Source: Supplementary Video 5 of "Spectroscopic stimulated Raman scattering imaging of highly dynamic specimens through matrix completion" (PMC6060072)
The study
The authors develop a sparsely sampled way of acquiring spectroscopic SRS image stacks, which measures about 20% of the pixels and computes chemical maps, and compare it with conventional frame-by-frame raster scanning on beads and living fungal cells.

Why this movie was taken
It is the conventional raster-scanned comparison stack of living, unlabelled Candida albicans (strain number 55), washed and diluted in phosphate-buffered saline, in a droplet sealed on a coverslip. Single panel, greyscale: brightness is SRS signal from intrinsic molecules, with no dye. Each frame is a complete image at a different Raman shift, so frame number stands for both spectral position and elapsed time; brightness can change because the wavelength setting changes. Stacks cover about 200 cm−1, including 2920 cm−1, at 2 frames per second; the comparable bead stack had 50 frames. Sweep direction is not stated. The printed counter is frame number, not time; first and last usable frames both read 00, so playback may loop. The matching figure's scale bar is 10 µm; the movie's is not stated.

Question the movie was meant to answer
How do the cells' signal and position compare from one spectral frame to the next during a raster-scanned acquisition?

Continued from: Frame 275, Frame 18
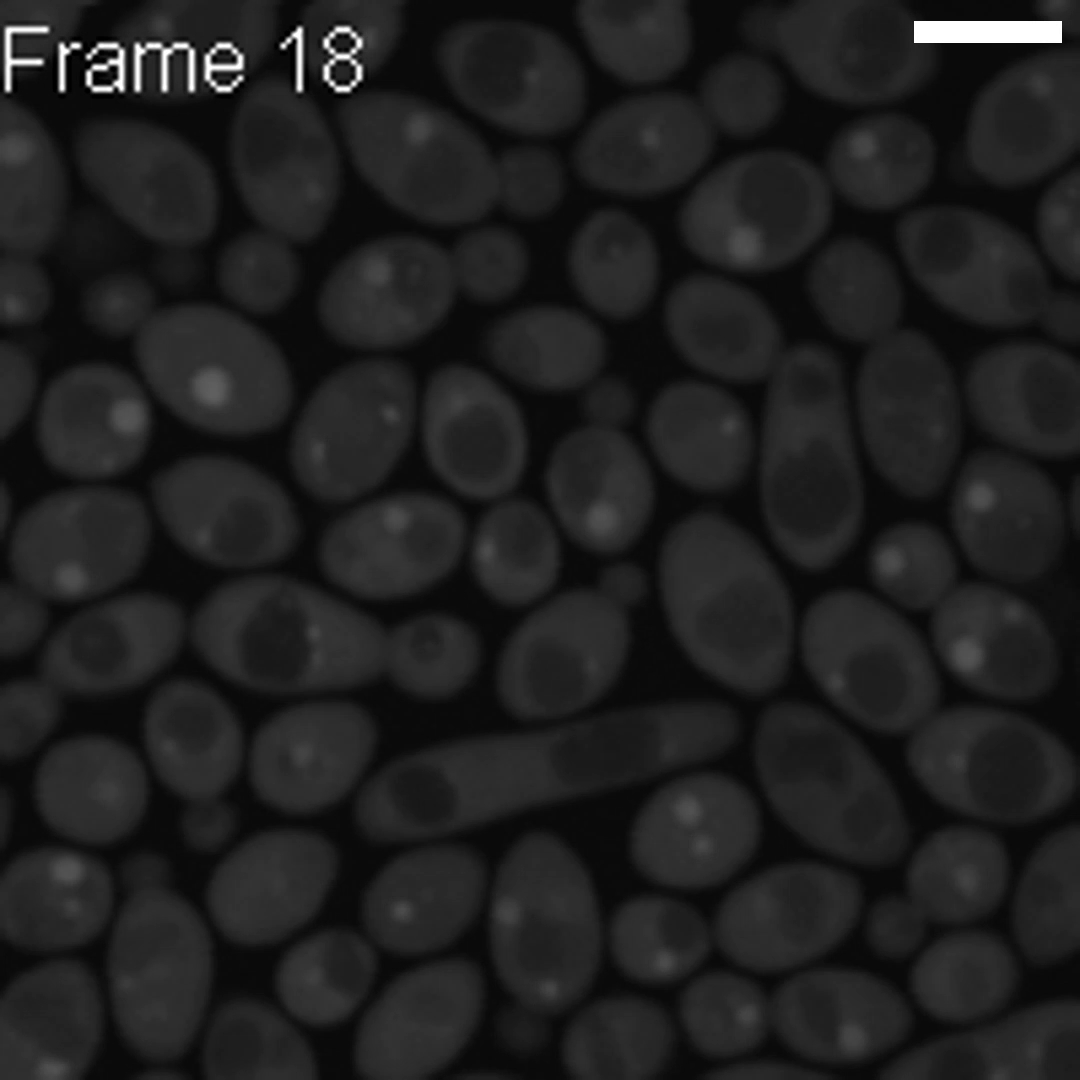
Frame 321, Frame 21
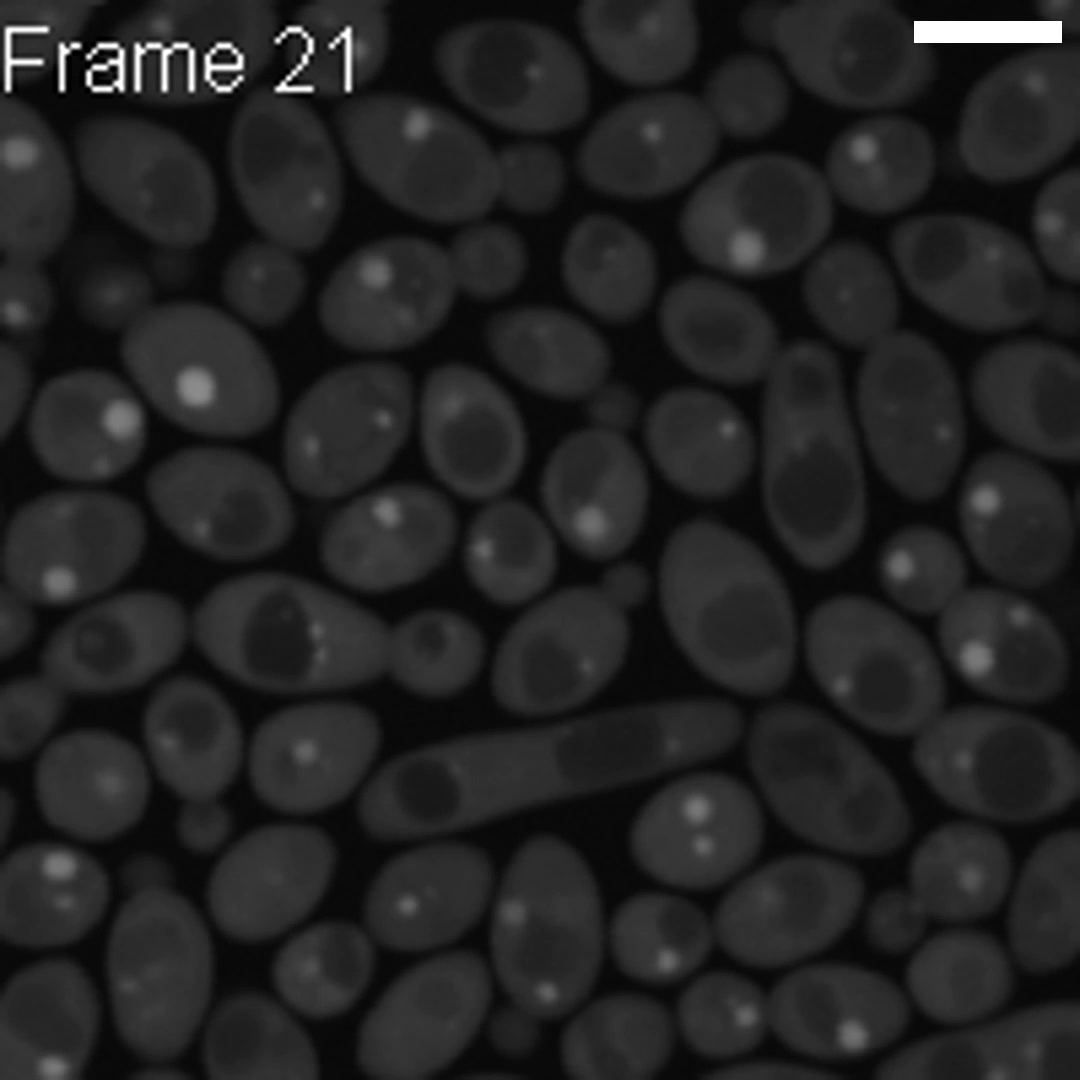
The yeasts' neutral lipid stores now gain signal faster than the protein-rich cytoplasm, so large droplets stand out sharply again. They strengthen by about 40% over 1.5 s in cells across the field, against little more than 10% for cytoplasm, which still means a changing Raman shift rather than new fat.

This is the second lipid rise. In a downward sweep it follows naturally: a modest =C–H peak from unsaturated chains, then protein CH₃, then the much stronger aliphatic C–H bands that every acyl chain carries. The saline keeps losing signal, as the water O–H tail would. On this reading droplets should far outshine the cytoplasm as the sweep approaches 2850 cm⁻¹.

The two bodies along the budded-looking yeast's vacuole also strengthen while keeping their positions, making small lipid droplets more likely there. The yeast with the largest droplet slides by nearly a tenth of its length, carrying the droplet with it. Two neighbours move the same way while cells on the other side of the field move oppositely, suggesting local fluid flow or pushing. No growth is resolved.

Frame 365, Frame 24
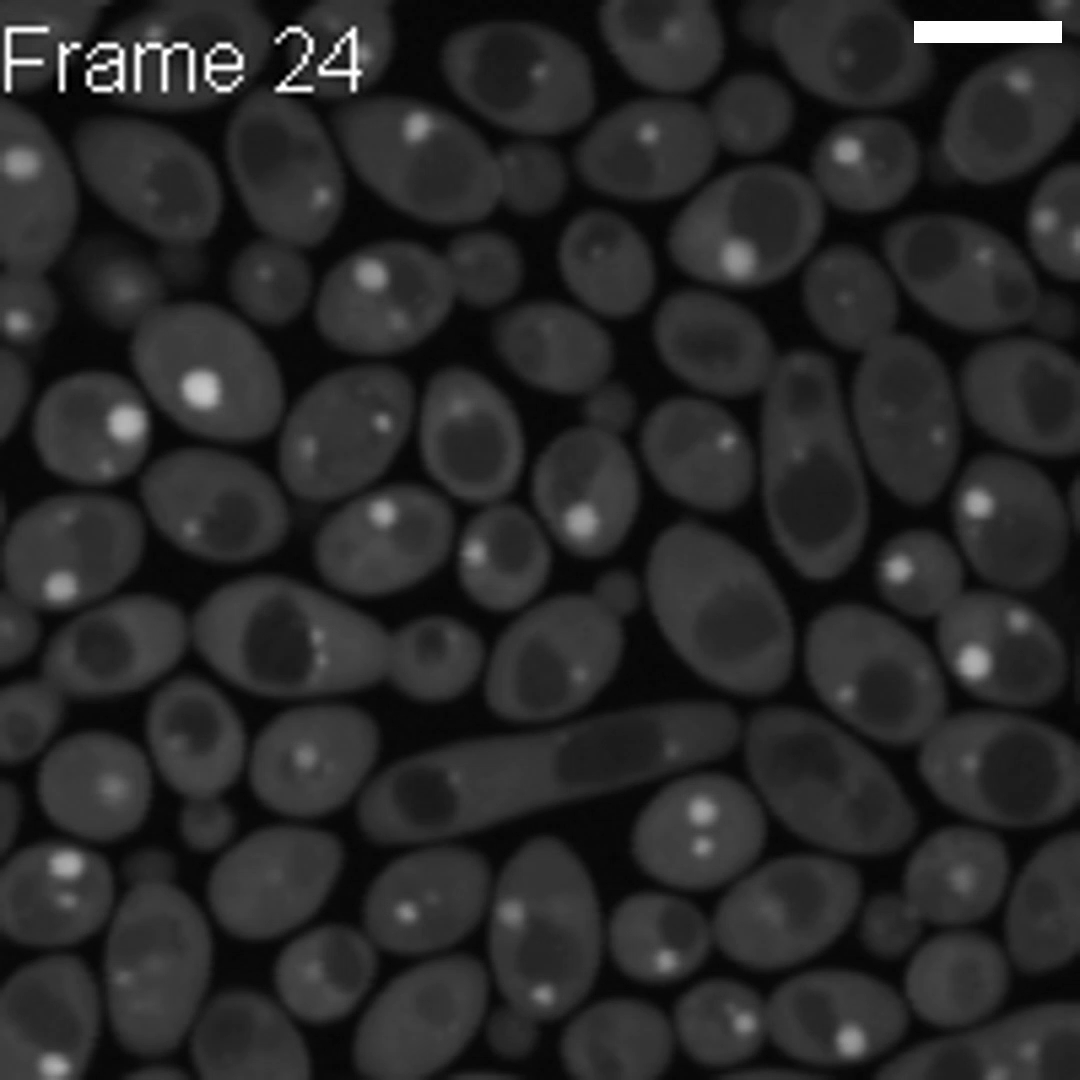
The yeasts' neutral lipid stores gain signal by nearly two fifths over about 1.5 s and the protein-rich cytoplasm by about a fifth, so droplets now clearly outshine their surroundings while protein is still climbing toward its own maximum. Every cell across the field changes together, which again points to a changing Raman shift. A downward sweep entering the region where protein CH₃ and lipid C–H bands overlap would raise both, lipid faster. A later peak and fall in each would test this.

In the yeast just behind the large budded-looking cell, a granule inside the vacuole fades and disappears, while the vacuole itself remains. That fits a loose body drifting out of the optical section, since lipid elsewhere is brightening.

The yeast beside and beyond the elongated vacuolated cell continue sliding together toward the middle of the layer, some by nearly a micrometre if the bar is 10 µm, carrying droplets and vacuoles along, while some yeast on the opposite side move against them. The filament-like cell barely moves and has not lengthened.

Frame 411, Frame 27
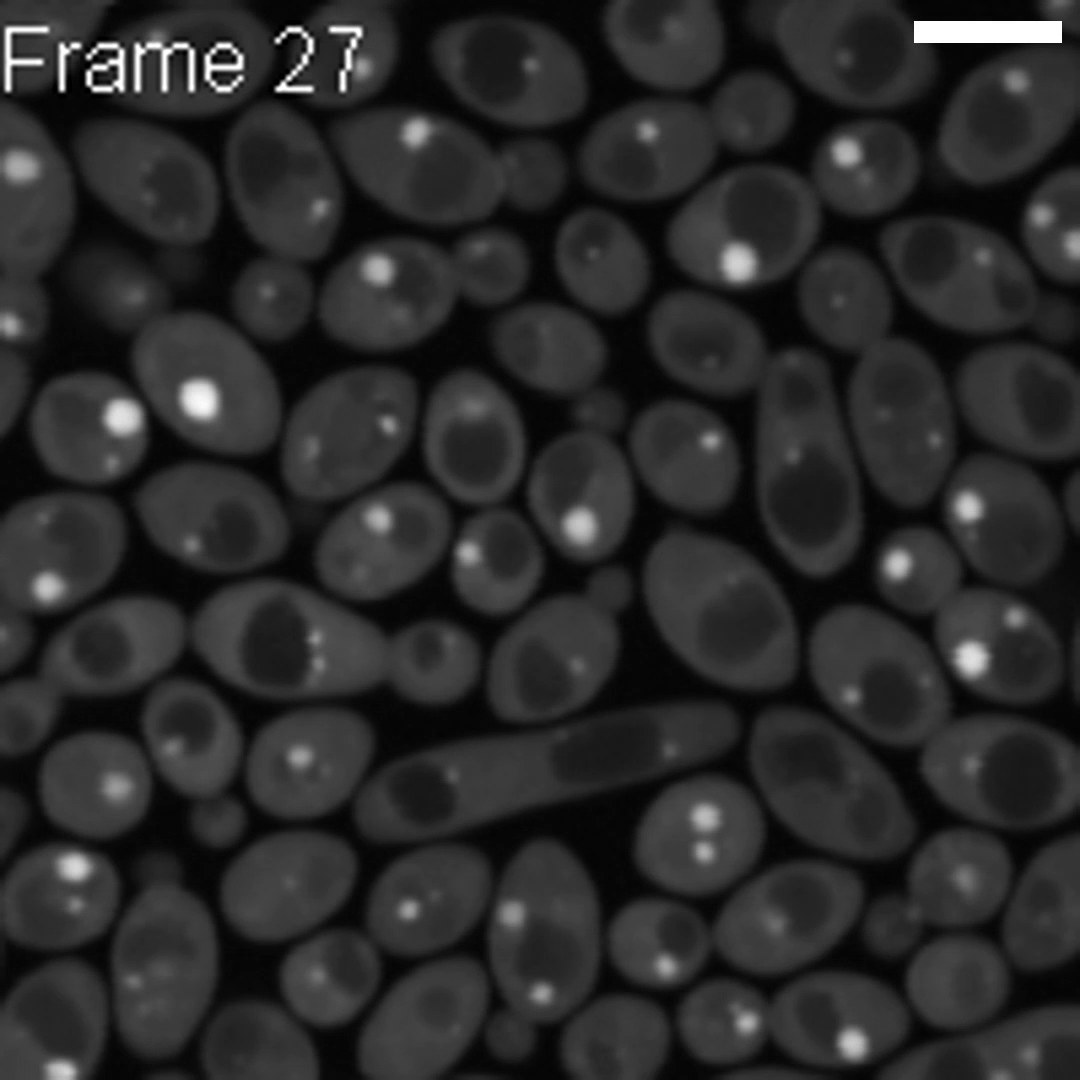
The yeasts' neutral lipid stores keep gaining signal while the protein-rich cytoplasm levels off and just passes its maximum near 26. Large droplets strengthen step by step over about 1.5 s, and the largest comes close to the top of the display range without being clipped, so its rise is real. Protein topping out while lipid still climbs is the order a downward sweep gives as it passes CH₃ near 2930 cm⁻¹, though no lipid peak has appeared yet.

The yeast with the largest droplet slides by nearly a tenth of its length, about a third of that droplet's width. Several cells ahead of and behind it move the same way, while the yeast beyond is displaced sideways. That pattern suggests local flow or contact pushing through the crowded layer, without any active motility.

In a small vacuolated yeast near the budded-looking cell, the bright body beside the vacuole, which had dimmed a second or two earlier, sharpens again. Probably a lipid droplet has drifted or rotated back into the optical section. The filament-like cell barely shifts and has not lengthened.

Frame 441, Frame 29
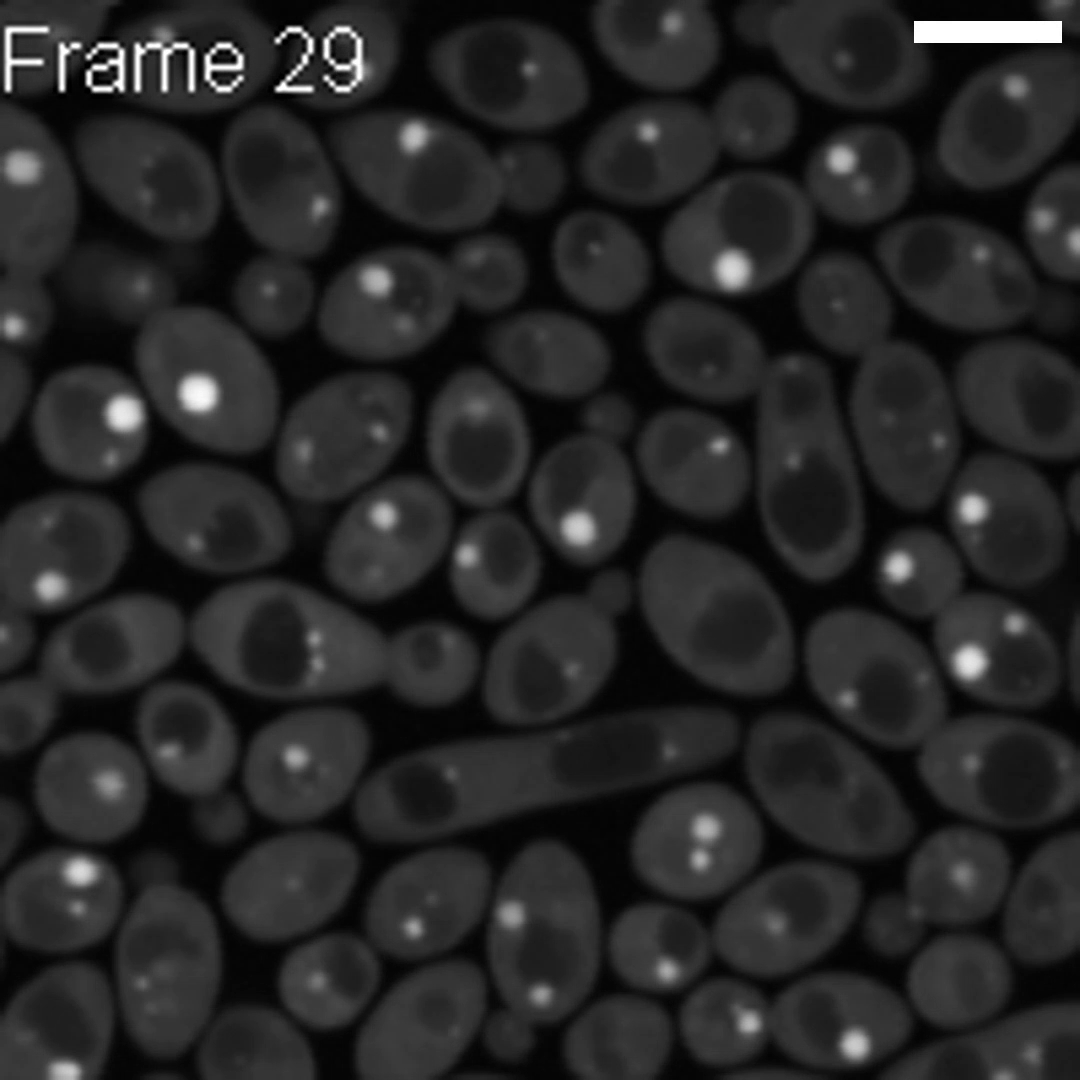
The yeasts' protein-rich cytoplasm now loses about a tenth of its signal while the neutral lipid stores pass through their maximum near 28, so the gap between the two widens because protein is fading rather than because lipid is rising. Both changes run through the whole population in about 1 s, so they report Raman shift, not protein loss. A downward sweep leaving protein CH₃ while still within the lipid C–H bands would do this. Only a few points in the brightest droplet reach the display limit, so the levelling is genuine.

In the yeast with a large droplet and a small round neighbour, tiny granules become distinct inside the vacuole while the cell shifts by about 6% of its length. Small rotation or granule drift has probably brought them into the optical section; new granules would not form this fast.

Yeast around the elongated vacuolated cell slide on toward the filament-like cell, but the large budded-looking pair and the filament-like cell hardly move. No growth is resolved.

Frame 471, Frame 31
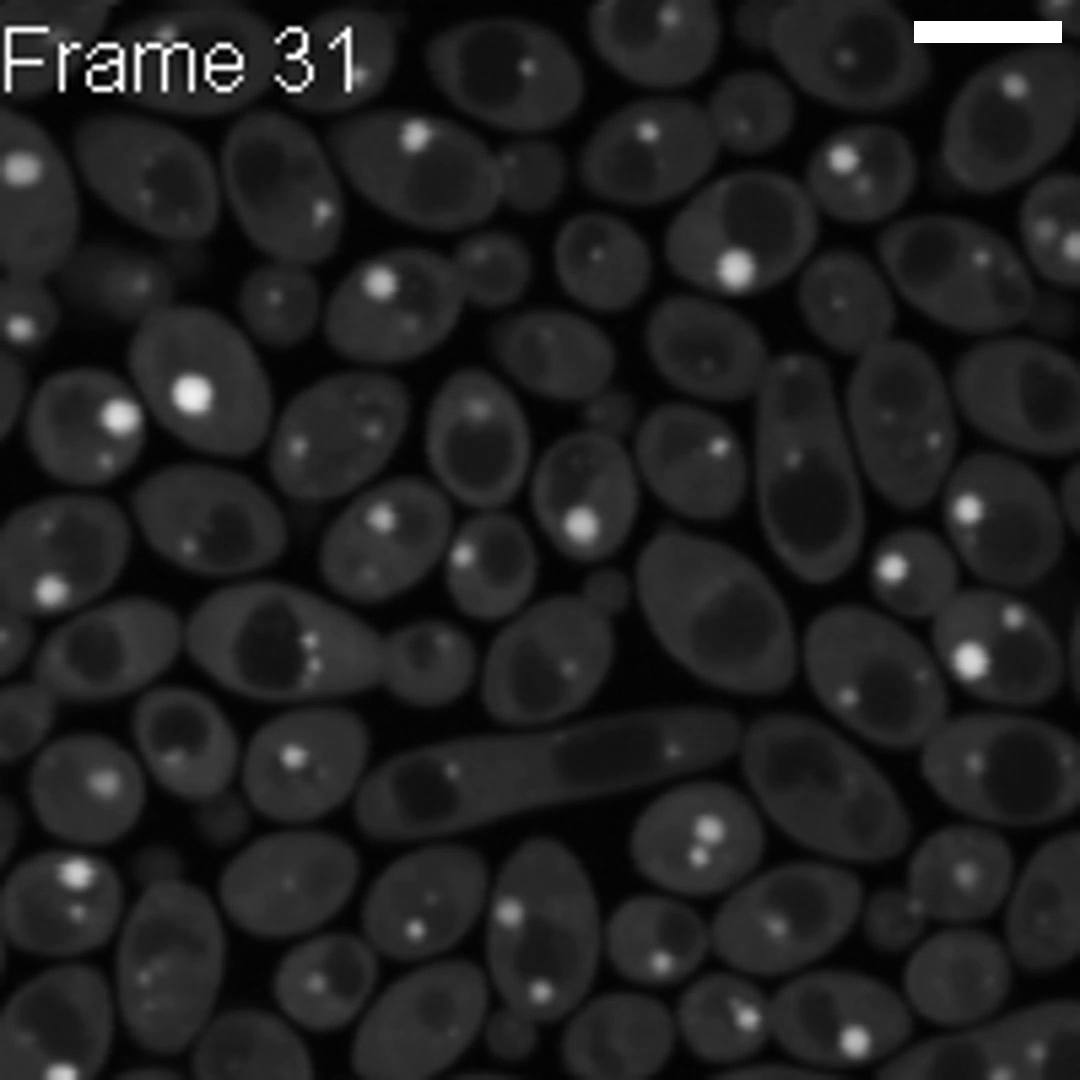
The yeasts' neutral lipid stores and protein-rich cytoplasm both lose signal over about 1 s, ending the long lipid rise. The largest droplets are visibly weaker by 31, and the cytoplasm loses more than twice as large a fraction. All cells fade together, so this probably reflects Raman shift rather than lipid breakdown, although a fall in laser power while tuning could contribute. The lipid maximum came only about two steps after the protein maximum, so it probably lies where lipid CH₂ and CH₃ modes overlap just below 2930 cm⁻¹. The symmetric CH₂ stretch near 2850 should still lie ahead in a downward sweep and would appear as a second rise or a slow lipid fade.

The large budded-looking yeast and its small partner, nearly still just before, now slip the same way together. That fits attachment, but nearby cells move that way too, so shared flow remains possible.

In a yeast with one large droplet, small granules become distinct inside the vacuole, while those in another yeast blur, as expected if loose bodies drift through focus. No growth is resolved.

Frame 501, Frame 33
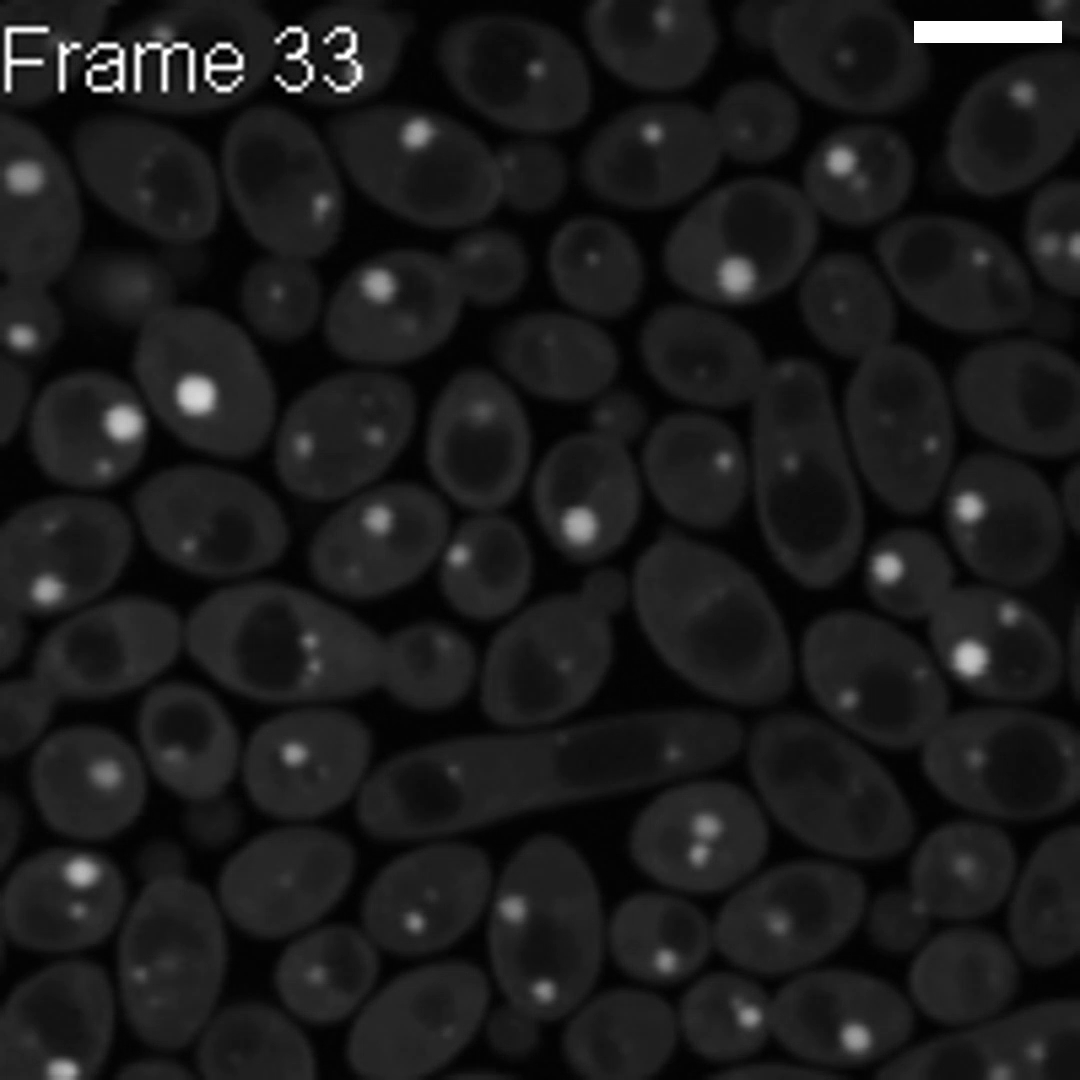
The yeasts' protein-rich cytoplasm and neutral lipid stores keep losing signal together over about 1 s, the cytoplasm by about a fifth and the droplets by about an eighth, so droplets stay prominent while vacuoles stand out less. A shared fade this fast is again spectral, or partly falling laser power, rather than metabolic. No second lipid rise has appeared, but lipid outlasting protein is what the low-wavenumber side of the C–H region would give.

Spacing supports a downward sweep. At 4–5 cm⁻¹ per step, the early lipid shoulder and the lipid maximum lie about 70 cm⁻¹ apart, as =C–H near 3010 and the aliphatic bands just below 2940 would. In the matching bead stack one bead type peaks about 22 steps before the other, in the order expected if they are polystyrene (3055 cm⁻¹) and PMMA (2950 cm⁻¹; PMC7586786) and the Raman shift is falling.

Yeast around the elongated vacuolated cell slide on toward the filament-like cell, while the budded-looking pair and filament-like cell stay nearly fixed. A blurred yeast lying outside the focal plane loses its small spot, so motion in depth probably also changes which organelles are sampled. No growth is resolved.

